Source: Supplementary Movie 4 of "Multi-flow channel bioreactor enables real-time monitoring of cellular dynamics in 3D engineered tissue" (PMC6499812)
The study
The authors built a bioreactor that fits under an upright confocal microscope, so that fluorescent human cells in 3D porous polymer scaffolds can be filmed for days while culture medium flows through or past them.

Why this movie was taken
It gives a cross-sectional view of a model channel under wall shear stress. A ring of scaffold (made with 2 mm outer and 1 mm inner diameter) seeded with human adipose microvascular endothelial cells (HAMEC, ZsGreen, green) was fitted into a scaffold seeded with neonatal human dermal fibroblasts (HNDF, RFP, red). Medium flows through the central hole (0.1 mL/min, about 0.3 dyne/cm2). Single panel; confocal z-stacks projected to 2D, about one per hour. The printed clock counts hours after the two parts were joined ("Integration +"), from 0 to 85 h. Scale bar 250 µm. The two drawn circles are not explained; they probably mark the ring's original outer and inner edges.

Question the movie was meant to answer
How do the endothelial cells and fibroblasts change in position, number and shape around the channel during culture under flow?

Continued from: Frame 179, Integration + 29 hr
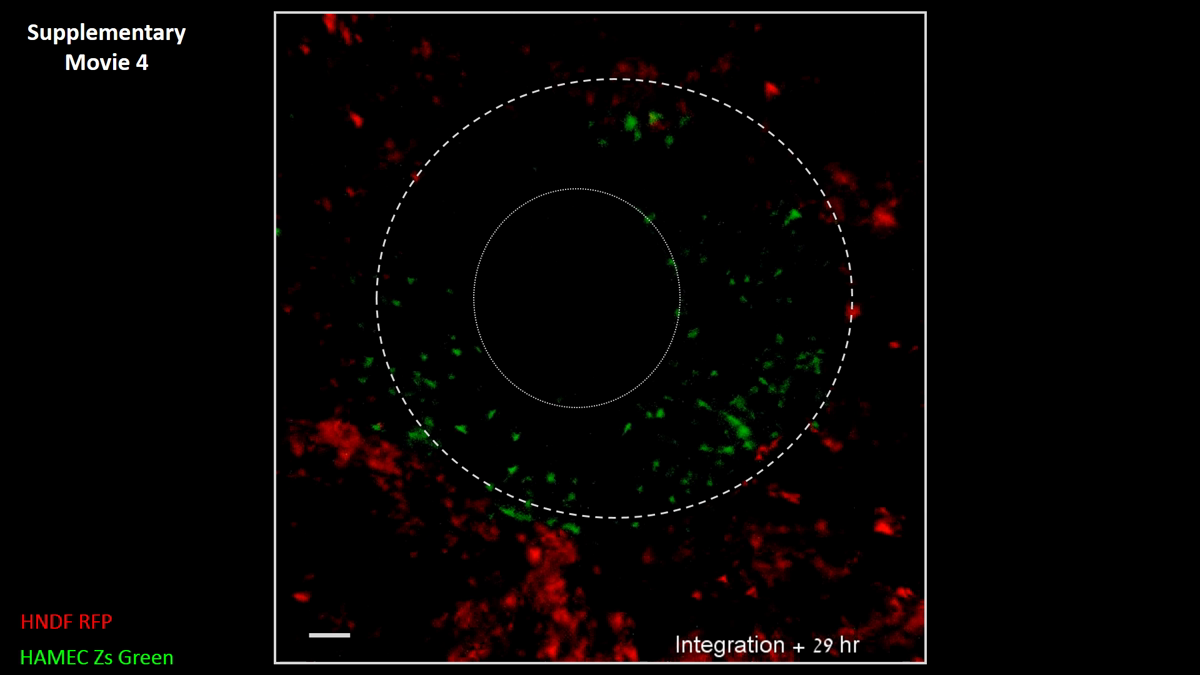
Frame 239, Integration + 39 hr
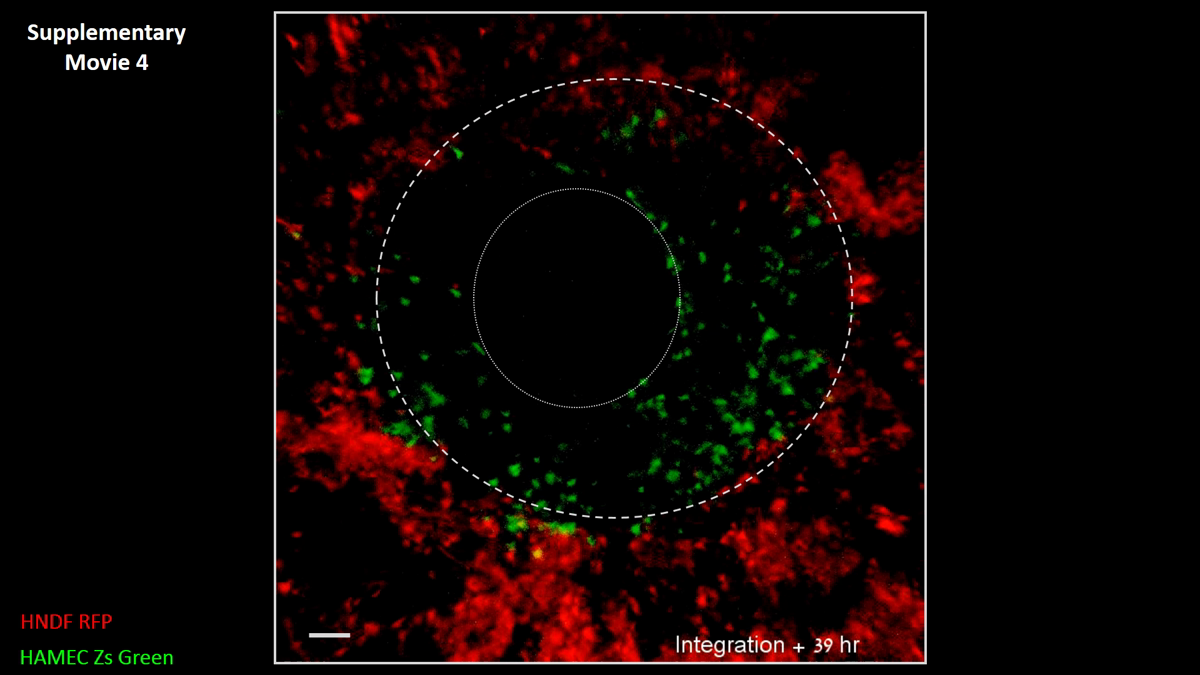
The HNDF are now building a more continuous stromal sheath around much of the ring. Over several hours the left cluster extends along a scaffold strut or neighbouring cells until it meets the seam, the lower cluster broadens, and the group at the upper right side fills into an arch. This gradual advance fits fibroblast spreading and migration with some division. Ten hours is short for growth alone, and the sharp rise after 37 hours probably includes better detection. Inside the top edge, the few HNDF seen ten hours ago have become a broad band with a thin chain reaching deeper, making shallow entry more likely.

HAMEC become denser in the lower right of the ring, where the earlier streak gives way to many separate cells, so it was not maturing into a vessel-like cord. At the lower seam, HAMEC and HNDF signals now overlap, suggesting intermingling, though projection could stack them. HAMEC also form a broken row along the right lumen edge, the first hint of partial lining; whether shear or simple spreading brought them there is unresolved.

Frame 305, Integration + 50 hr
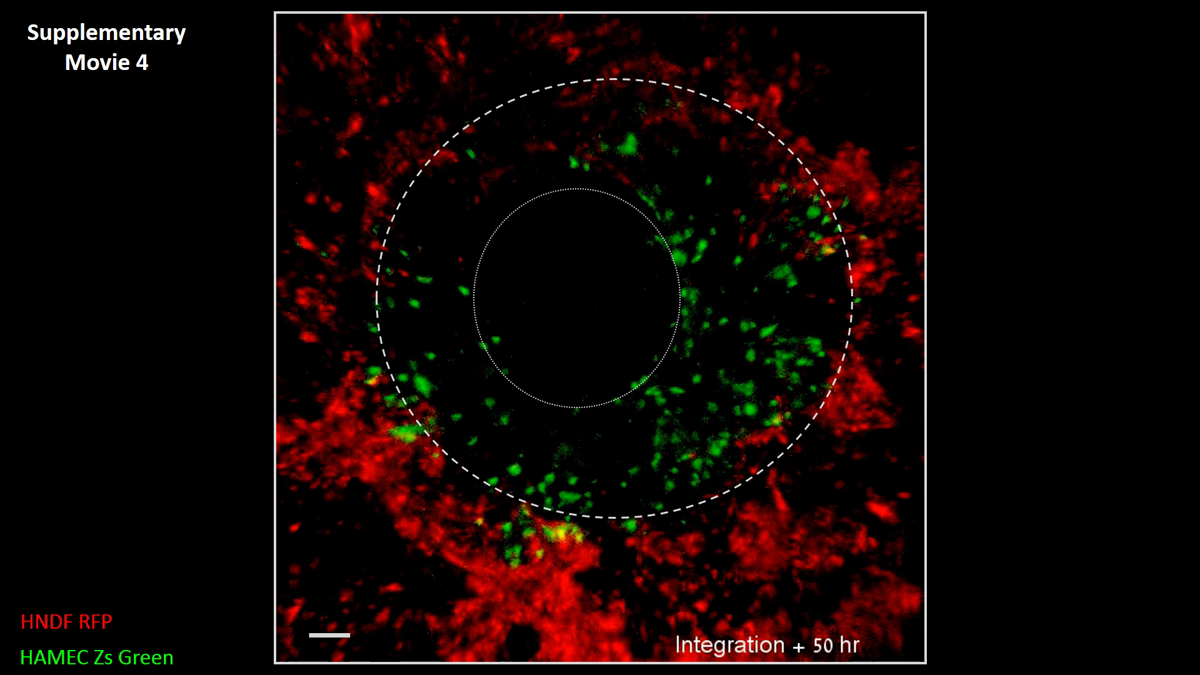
The HNDF are now entering the ring, so the boundary is becoming a mixed zone. In the lower right, HNDF just inside the seam elongate and branch toward the HAMEC, mainly after 44 hours, while the cluster outside extends a pointed process toward the ring. The neighbouring cluster tightens into a wedge against the seam. This gradual, directional change fits fibroblast crawling and traction along scaffold struts or matrix, perhaps guided by HAMEC-derived factors such as PDGF, though free space alone could draw them in. Signals also overlap at the left, bottom and upper right seams, consistent with close association, but projection cannot prove contact or pericyte-like support.

HAMEC thicken the right lumen-edge row into a loose band several cells deep by about 44 hours, and it persists. They therefore accumulate near the flow without forming a flat, continuous lining; the opposite edge stays sparse. HAMEC also become more numerous in the upper right ring, probably through migration plus some division. They still form no connected network.

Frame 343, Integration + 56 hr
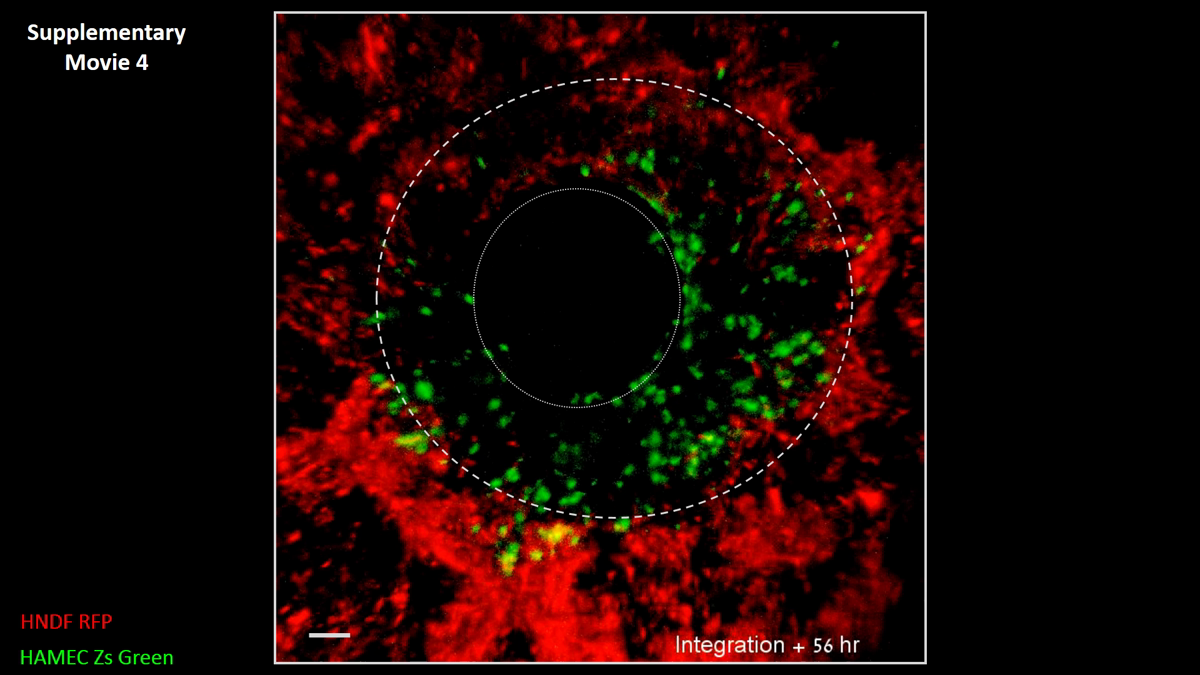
The HNDF now occupy the ring more widely, reaching the lumen side of its upper wall. A loose arc of small HNDF there becomes clear from about 53 hours and strengthens by 56, some within roughly 100-200 µm of the channel. That is too deep to have been crossed from the seam in six hours. Faint signal was already present, so they probably entered earlier and are now spreading, dividing or better detected. In the lower right, HNDF lie farther among the HAMEC, continuing the gradual invasion. Outside, the HNDF masses look nearly confluent, but both populations dim at 52 hours and brighten together afterward, so much of that gain is probably optical.

HAMEC keep their right lumen-edge band, which looks more compact, and a few now sit along the lower edge, extending the partial lining. Near the upper right edge HNDF overlap HAMEC, possibly the start of perivascular support, though projection cannot show contact. The left edge remains sparse.

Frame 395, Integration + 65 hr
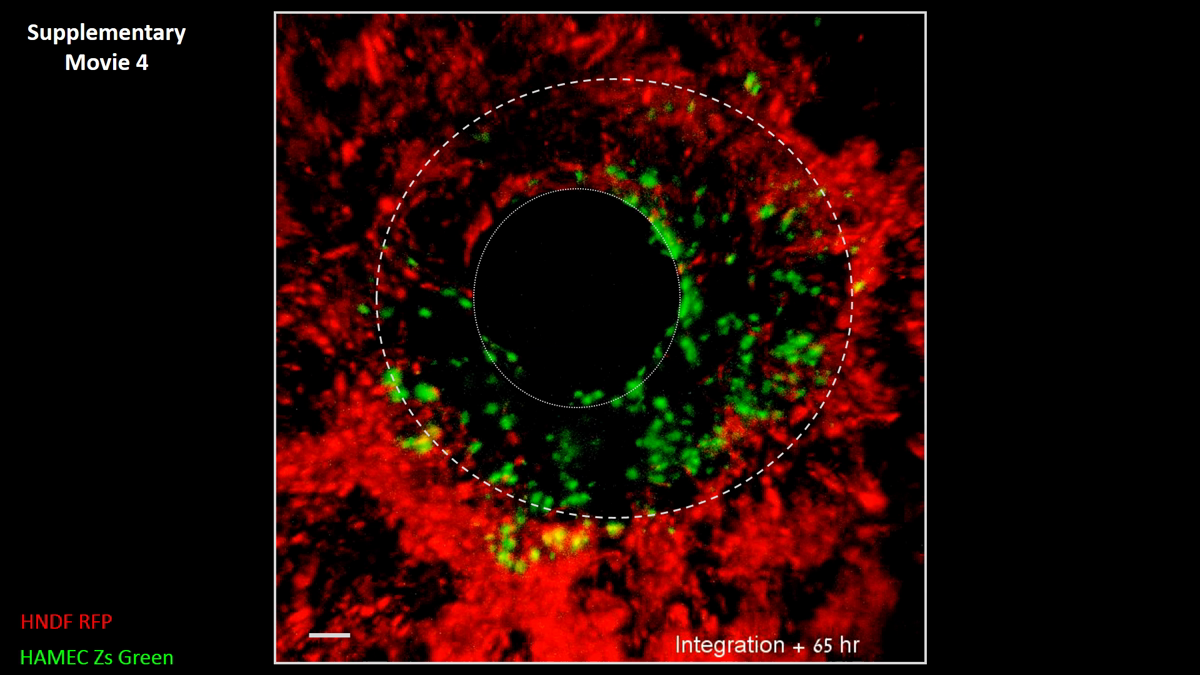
Both cell types are now lining the channel, each along its own stretch of wall. The HNDF that reached the lumen side of the upper wall draw together from loose spots into a narrow arc. It emerges around 60 hours and by 65 has strengthened and curved down the upper left edge, where HAMEC are scarce. Crawling and traction along the exposed wall could produce this, though better detection adds to the final brightening. The flow presumably runs along the channel, so cells drawn out around its circumference are probably following wall curvature rather than aligning with shear.

HAMEC at the upper right edge condense by about 59-60 hours into a thinner, more continuous strip. The loose, several-cell-deep band noted earlier is thus partly flattening into a lining, although gaps remain and junctions are unproven. The lower left edge stays sparse.

At the lower seam, mixed HAMEC-HNDF groups largely hold their places, suggesting lasting association. HNDF dim around 59 hours and then recover, so their denser look outside is not clear growth.

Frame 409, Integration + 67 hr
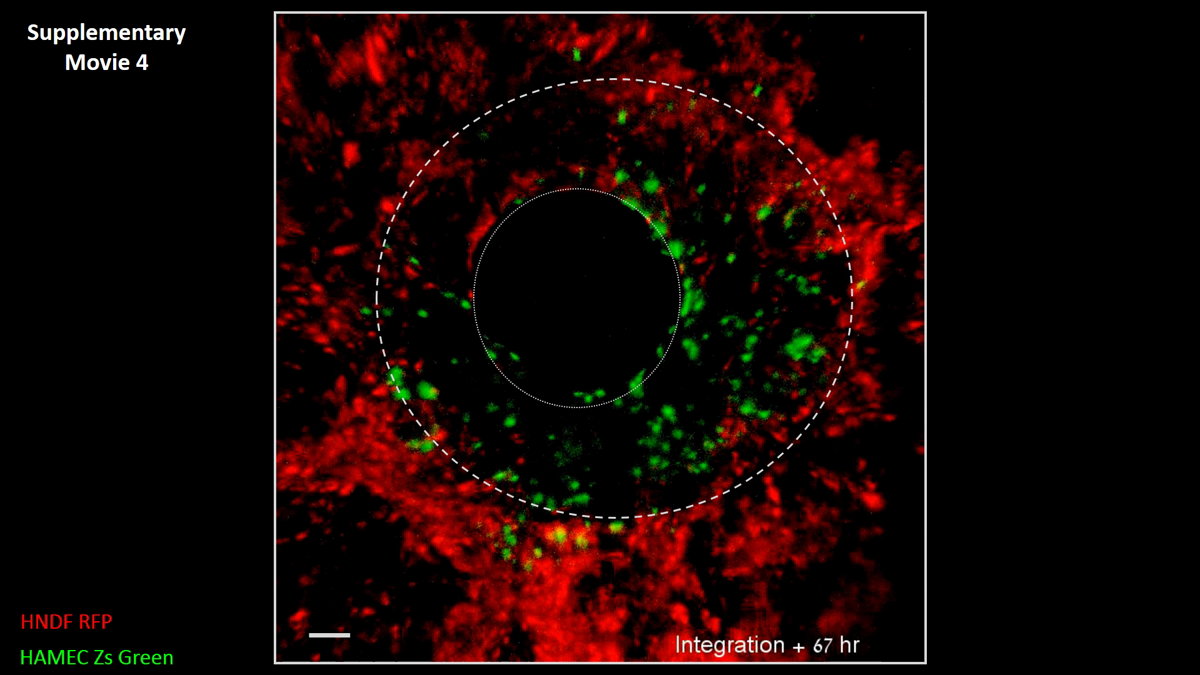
The co-culture mostly holds its arrangement, with both populations still attached. HAMEC and HNDF weaken together over two hours, even far from the channel, but the remaining cells keep their places, so changed focus or detection is likelier than shared death or shear-driven loss.

With weaker signal, the HAMEC strip on the upper right lumen wall separates into distinct cells and small clumps. This tempers the earlier reading of a flattening lining: its continuity partly depended on brightness, and a sealed endothelium is unlikely there. The HNDF arc on the opposite upper wall fades but stays in place, supporting real settlement on that wall.

At the lower seam, individual HAMEC remain embedded among HNDF, consistent with lasting association. One HAMEC group in the outer lower right ring, already a compact clump at 65 hours, fades much less than HAMEC elsewhere and keeps its outline. Close packing by cell-cell adhesion would make it so bright, though a small focal change is also possible.

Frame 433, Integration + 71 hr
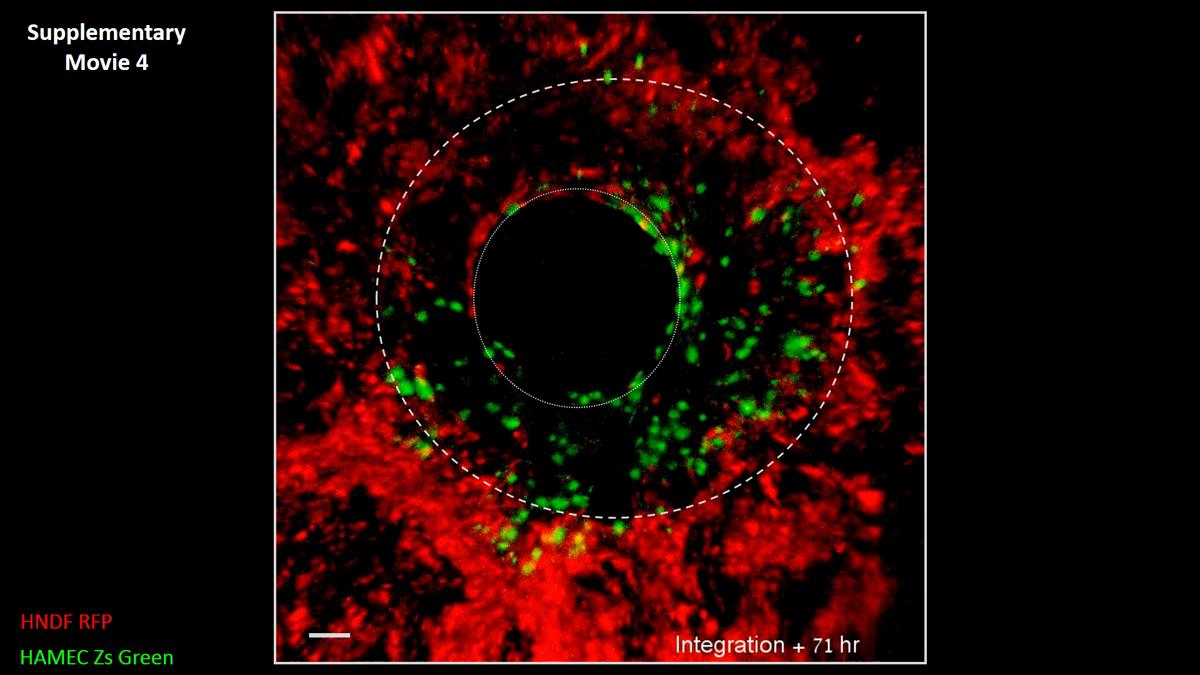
Both cell types are closing up around the upper channel wall into a thin, mixed lining. The HNDF arc on the upper left wall narrows and extends across the top until it nearly meets the HAMEC on the upper right. There, HAMEC that were distinct clumps form an almost continuous strip, with HNDF signal overlapping it. The inner face of this upper lining lies roughly 40-50 µm farther into the channel than at 67 hours, while HNDF outside hold their positions, so the wall itself may be starting to move inward. Spreading and traction along the wall would produce this. The strip's return after dimming moderates the last note's doubt about its continuity, but junctions, a seal and any role for shear remain unproven. The lower left wall is still patchy.

At the lower left seam, HNDF appear more clearly inside the ring from 69 hours, one as a thin process among HAMEC, consistent with continued invasion. HAMEC along the bottom seam form a short row. HNDF brighten broadly at 69 hours, so their denser masses are largely optical rather than growth. Some HAMEC newly visible at the top seam lie too far from earlier cells to have crawled there.

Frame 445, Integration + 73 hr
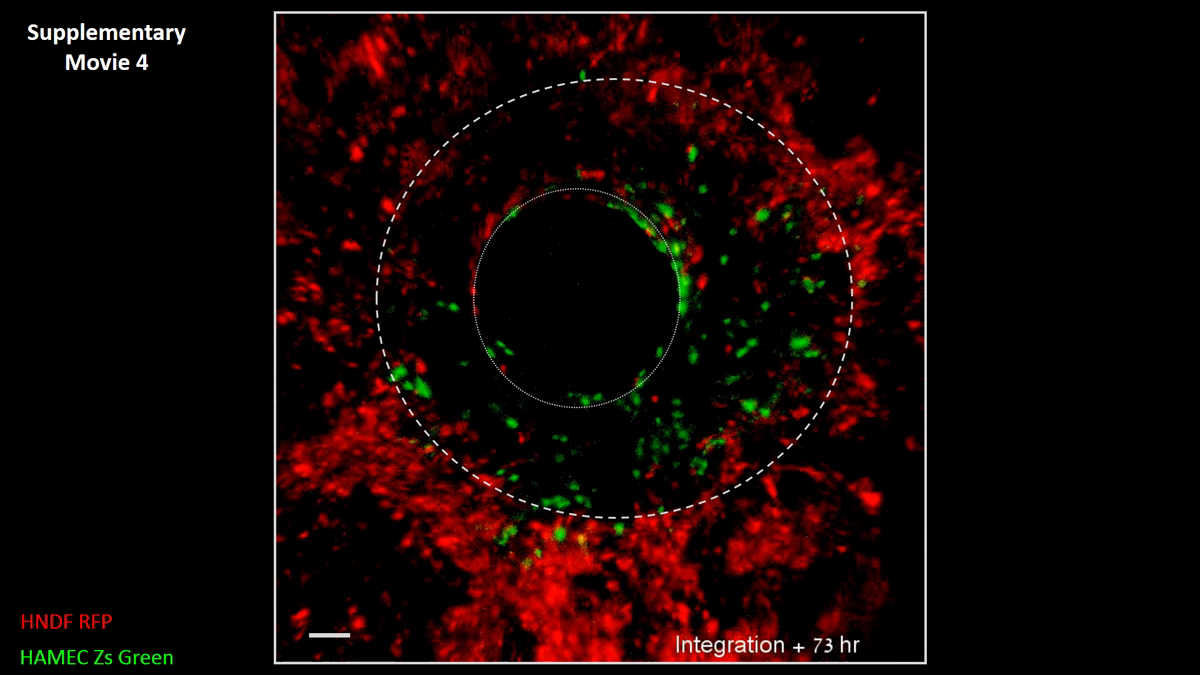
The HAMEC on the right channel wall are holding together as a thin, nearly continuous strip. Both populations dim by 73 hours, even far from the channel, while most cells keep their places, so changed focus or detection explains this better than cell loss. During the dimming at 67 hours this strip broke into clumps; now it stays mostly joined and close to the lumen edge, which supports real flattening and cell-cell adhesion, though not a sealed endothelium. The HNDF arc on the upper left wall thins and breaks up across the top, so its near-closure at 71 hours depended partly on brightness.

At the lower left seam, a rounded HNDF that overlapped a HAMEC group now appears beside it, and much of the mixed signal at the bottom seam resolves into separate HAMEC. The cells are probably close neighbours, but some earlier overlap was likely stacking in projection. One HAMEC brightens in the upper right ring, beside HNDF signal, too abruptly for division and probably by entering focus.

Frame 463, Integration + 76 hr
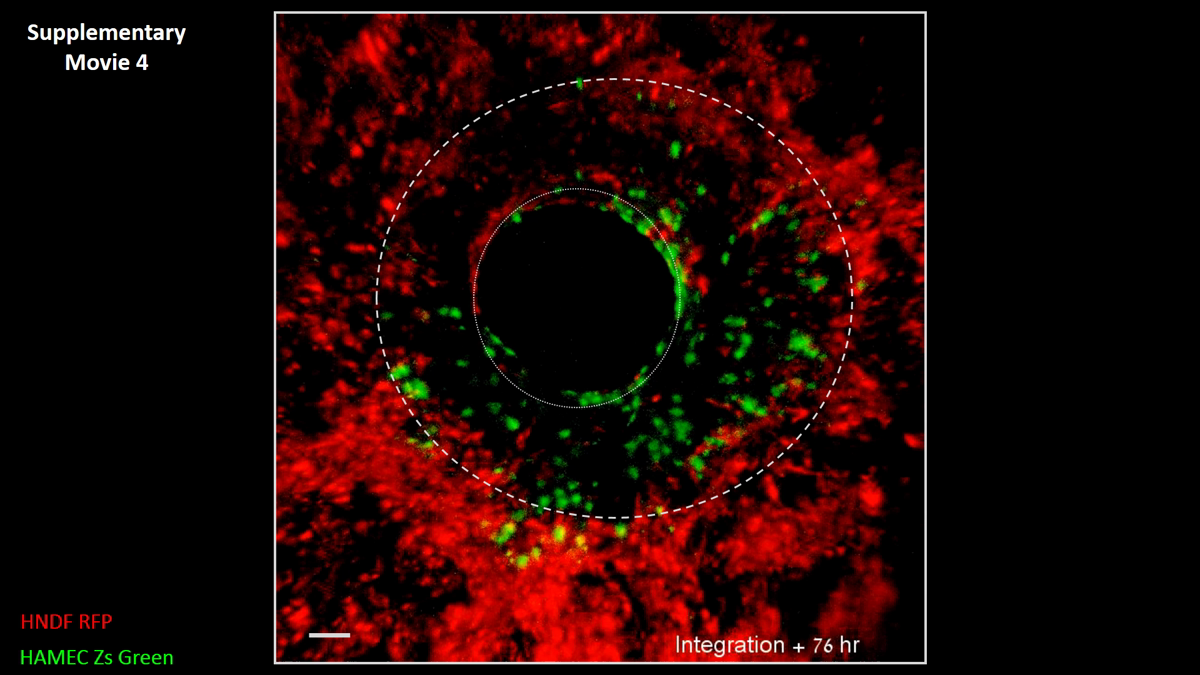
The co-culture keeps its layout while its channel lining extends and moves inward. HAMEC and HNDF dim slightly at 74 hours and brighten together by 75, far from the channel too, so the denser HNDF masses and extra HAMEC mostly reflect better detection rather than division. Against that caution, HAMEC along the bottom wall change from separate cells into a short, nearly joined row, probably by spreading, though brightness contributes. The HNDF arc on the upper left wall and the HAMEC strip opposite persist, supporting stable attachment under flow. Across the top, their inner face advances another 20-30 µm in about three hours and now lies roughly 100 µm inside the drawn edge. HNDF outside do not shift, so the upper wall is creeping into the lumen, perhaps by fibroblast traction. The lower left wall still has gaps.

One change looks like true migration: the HAMEC that brightened in the upper right ring shifts steadily by roughly 100 µm over three hours while nearby cells hold position. That is fast but plausible crawling, and it leaves the HNDF signal beside it, so that pairing was transient. At the lower seam, overlap returns with brightness, so close association remains likely but contact is unproven.

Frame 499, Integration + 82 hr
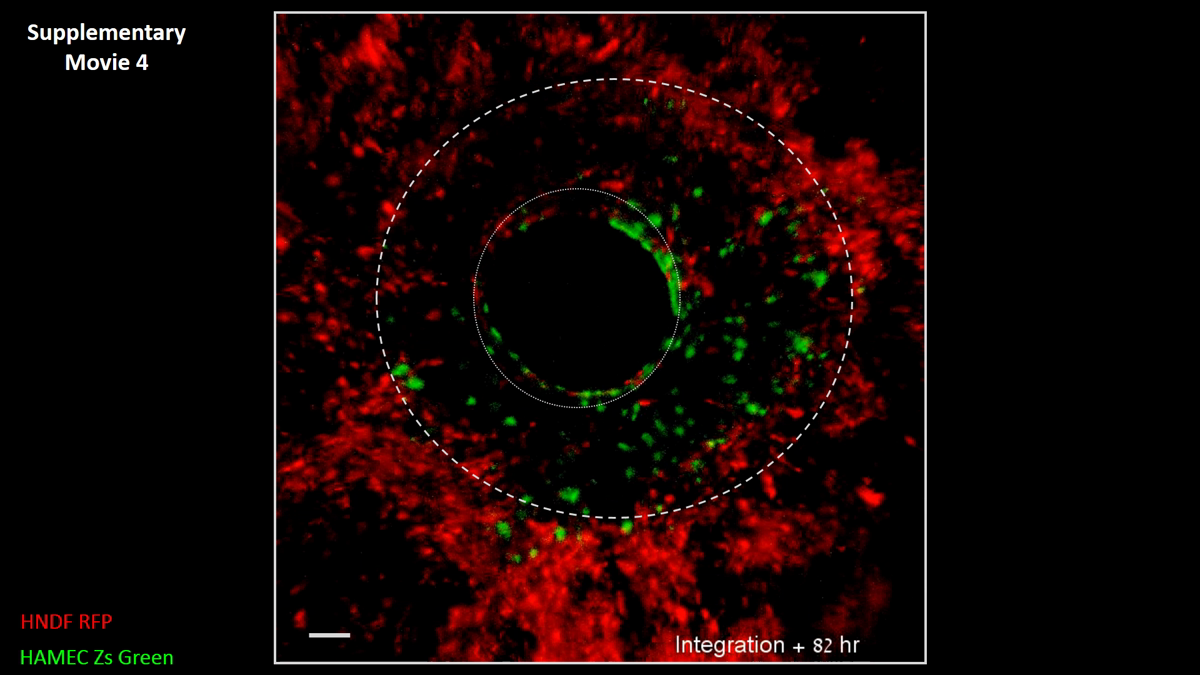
The two cell types are closing the lower left gap in the channel lining together. HAMEC along that wall draw into a thin, curved chain interspersed with HNDF, which meets the bottom row, itself now narrower and flanked by HNDF signal. The chain builds gradually from about 79 hours and survives the dimming at 82, so spreading and crawling along the wall are more likely than brighter detection. It remains broken, so this is a mixed partial lining rather than a sealed endothelium.

The lining keeps creeping into the lumen. The top HNDF arc and upper right HAMEC strip advance about 60 µm in six hours, roughly 10 µm per hour, and their inner face now sits about 150 µm inside the drawn edge; the right wall moves less and the bottom row least. Cells deeper in the ring and HNDF outside hold position, which argues against a whole-sample shift. HNDF traction or cells bridging over their own matrix could cause this; dermal fibroblasts in other porous scaffolds span and fill pores as tensioned chords (PMC3764044). A different depth is possible but would hardly give so steady an advance.

By 82 hours both populations dim everywhere, so the thinner HNDF masses and sparser HAMEC outside are probably optical.

